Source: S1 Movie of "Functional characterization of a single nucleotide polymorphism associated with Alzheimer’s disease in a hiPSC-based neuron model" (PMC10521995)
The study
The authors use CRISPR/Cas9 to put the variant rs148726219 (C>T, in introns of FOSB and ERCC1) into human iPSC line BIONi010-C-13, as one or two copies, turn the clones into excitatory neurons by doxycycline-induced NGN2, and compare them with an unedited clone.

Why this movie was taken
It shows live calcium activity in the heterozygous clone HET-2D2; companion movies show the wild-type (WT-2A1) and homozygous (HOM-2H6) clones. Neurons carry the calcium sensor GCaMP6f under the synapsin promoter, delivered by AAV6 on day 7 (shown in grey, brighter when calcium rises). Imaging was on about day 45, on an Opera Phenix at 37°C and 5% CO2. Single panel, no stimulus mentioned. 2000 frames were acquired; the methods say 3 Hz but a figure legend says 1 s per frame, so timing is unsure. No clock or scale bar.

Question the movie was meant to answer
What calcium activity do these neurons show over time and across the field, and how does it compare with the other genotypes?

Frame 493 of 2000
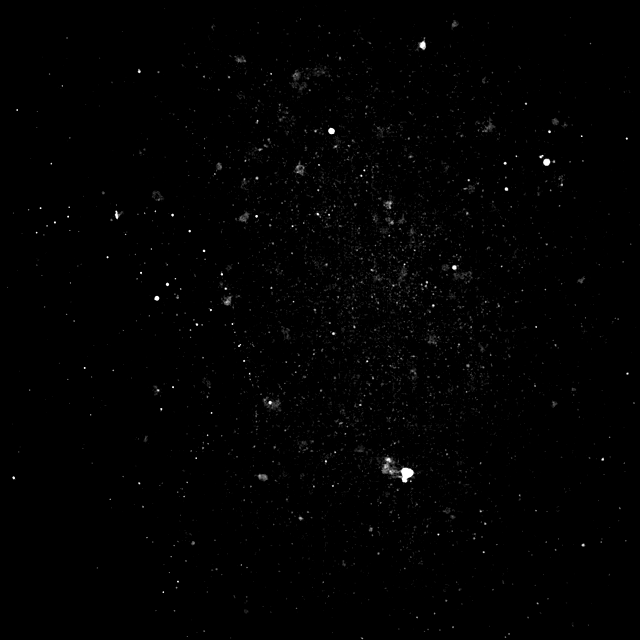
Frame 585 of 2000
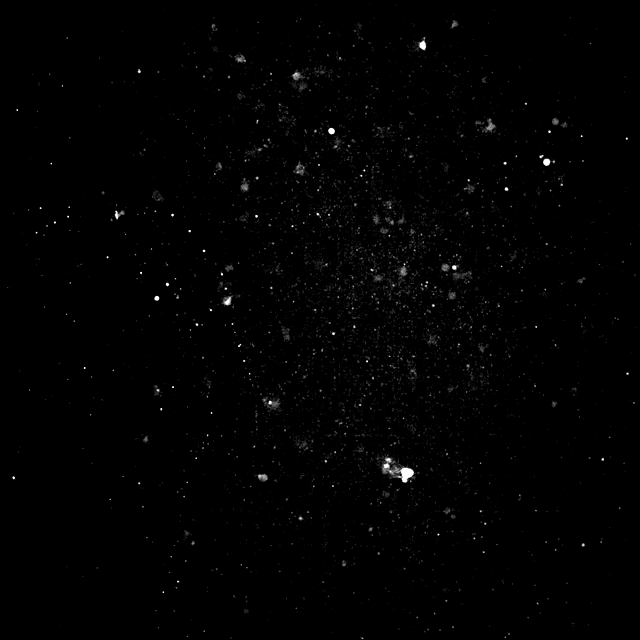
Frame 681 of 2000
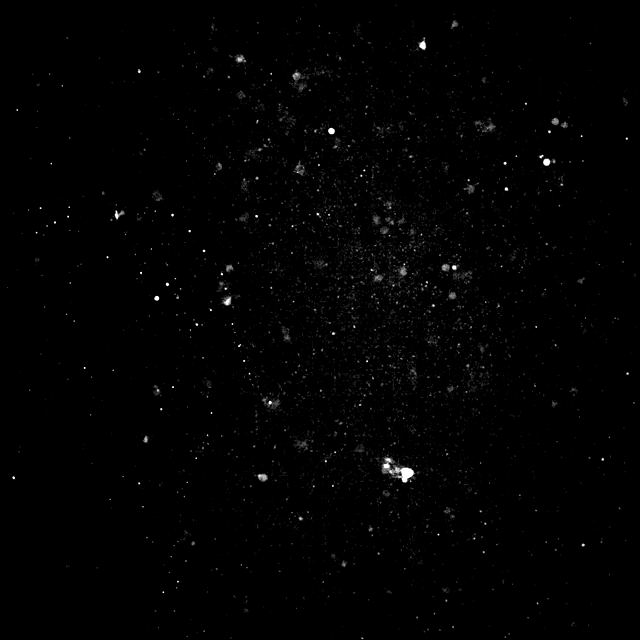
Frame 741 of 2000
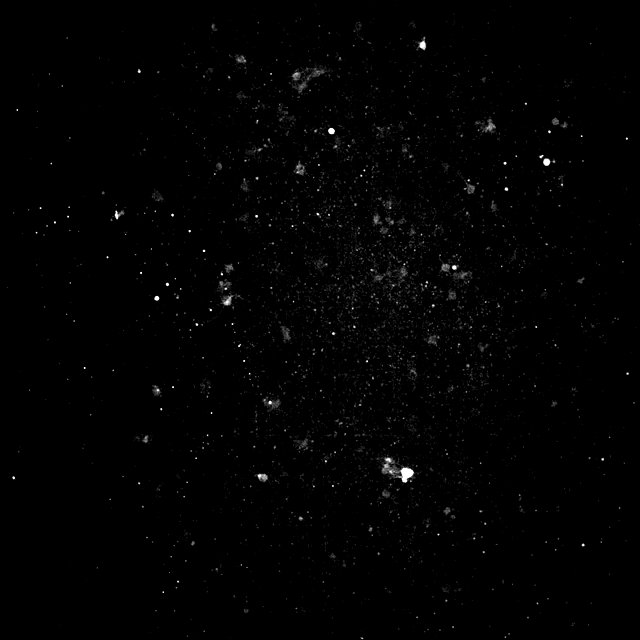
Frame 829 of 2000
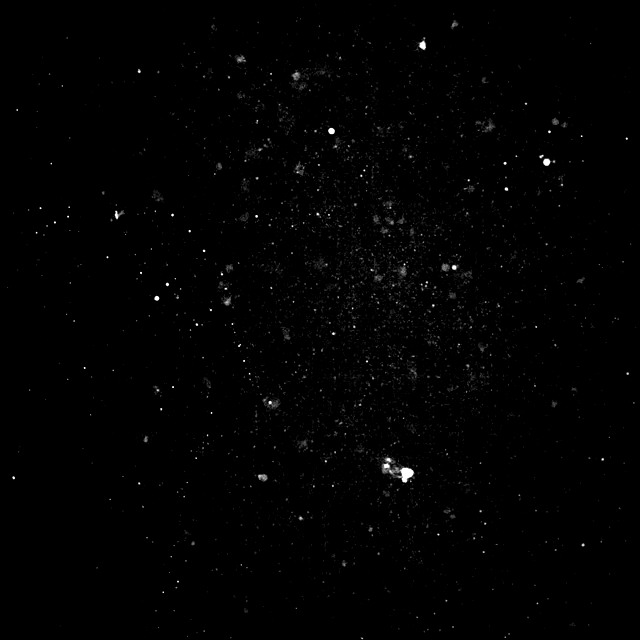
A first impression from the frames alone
A soma left of centre is often raised in the last distinct image before a network burst. In the contact sheets this soma is raised while most neighbours are dim at 493, 893 and 1581. The notes add 737. Bursts begin or peak at 497, 741, 897 and 1585, so each rise falls one distinct image (4 file frames) earlier. About 13 solo rises of this cell are named in the notes (165, 193, 457, 493, 613, 661, 717, 737, 893, 1193, 1237, 1257, 1581), and four of them fall in that slot. With 54 bursts in about 500 distinct images, chance would put roughly one or two there. The notes rejected a trigger role because most solo rises lead to nothing. A cell can still raise burst probability while usually failing, as known for leader neurons in cultured networks. Caveats: several of these frames were note frames at the end of an interval, so sampling is biased. The cell could also be an early follower of an unseen initiator, including one outside the field.

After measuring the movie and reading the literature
Restless neuron seen before bursts, probably by chance
One human neuron in a dish often lights up weakly on its own; 9 of its 35 solo flickers came in the last image before the whole network fired, but about 6 of 35 would do so by chance given that flickers and bursts both become likelier as the network rests.

First, what could not be tested: no stimulation, ablation, faster recording or second movie of this cell exists, so cause is untested. The two tests that can be run, burst probability after solo events and order of recruitment, came out against the claim.

The heterozygous culture fires in near-complete bursts separated by quiet gaps. One soma left of centre brightens alone, to roughly a fifth to two fifths of its burst level, and fades within an image or two. At 493, 893 and 1581 this falls in the last quiet image before a burst; at 737 the burst proper starts two images later. The adjacent dot does not change, so the rises are real.

The link to bursts is weak. From 119 somas I found 54 bursts. Of 35 solo rises, nine fell in the last quiet image. Bursts become likelier the longer the network has rested, and so do the rises. Matching for rest time predicts 5.7 (p=0.09). One of eleven thresholds gives p<0.05 (7 of 18 against 3.4), and searching all cells makes that 0.12. Within two images the excess nearly disappears: 14 of 37 against 12.9.

Some results lean the other way. Without time matching, p was 0.012-0.042, and the cell ranked first in strict definitions; it also ranked first at the best matched threshold. The test would miss a weak predictor.

Order of recruitment is independent of event counting. A leader should be ahead when bursts build slowly. In all six slow bursts, 69-87% of cells were further up; in five partially recruited images it sat near the middle. This is not explained by resting brightness: adjusted, it stays at the 12th-18th percentile. Before the burst at 745 it rose at 737 and faded at 741 while others were being recruited. So it is neither a consistent leader nor a consistent early follower.

Neither companion movie has a cell that passes (0 of 2), though quiet gaps in the wild type are poor.

The paper analyses cofiring size and rate only. Its supplementary raster displays isolated firing without comment, and I could not prove which row is this cell. Burst-predicting and leader neurons are known in rodent cultures at 50-150 ms scales, far finer than this movie.

Conclusion, limited to this one cell in one movie: solo activity is confirmed; a burst-raising role is not supported, though a weak one is not excluded. Shared recovery plus selective sampling is the likeliest account, and is inferred.

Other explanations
(1) Weak burst-probability raiser, about 12%. For: point excess 1.4-2 fold for thresholds 0.10-0.30, uncorrected p=0.026 at one. Against: not robust to threshold or correction; other cells score as well at lower thresholds (x 388, y 203: 5/13 against 2.2, p=0.043; x 139, y 218: 5/16 against 1.9, p=0.027); 26 of 35 rises not followed in the next image. (2) Early follower of an unseen initiator, about 5%. Against: late in 6 of 6 slow bursts; at 741 and 1821 others are recruited after it has decayed. (3) Artefact (display, light spill, drift), under 3%. Against: soma-shaped local rises falling to 0.27 in the next image, neighbouring dot constant. (4) Burst already starting within the -1 image: cannot be resolved; a distinct image may span 1.3 s (4 frames at 3 Hz) or 4 s (4 frames at 1 s), inferred from the file.

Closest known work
Nearest opened: PMC4673430 (passages): electrodes that consistently fire within 50 ms before bursts in rodent cortical cultures (burst predictors). Same question; there with fine timing and consistent prediction, here one human cell, coarse timing and no reliable prediction. PMC3704672 (opened): major burst leaders in rat cortical networks fire first and drive evoked patterns; our cell is not early. PMC6554329 (passages): burst initiation zones have moderate rather than highest activity and onset electrodes speed up about 150 ms ahead; fits a very active cell that does not initiate. PMC3704913 and PMC5567348: search openings only. Nothing established is left as new.

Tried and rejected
Fisher tests with noise-scaled thresholds (5/11 to 6/17, p=0.012-0.042): rejected as the main test because the cell's own activity inflates its noise estimate and time since burst is ignored, but they favour the reader. Continuous pre-burst brightness p=0.098, rank 21 of 119 by p and 3 by size; rise p=0.07, rank 25. A loose definition of quiet makes many cells look predictive because the burst has already begun. By-product not claimed: recruitment order in 11 slow or partial onsets is repeatable (rank correlations 0.38-0.72, p=0.0005), earlier towards the right (rho 0.32), but earliness correlates with resting brightness (rho 0.47), so scattered light or normalisation may contribute. Not possible here: faster imaging, stimulation, ablation, an independent recording of the same cell.

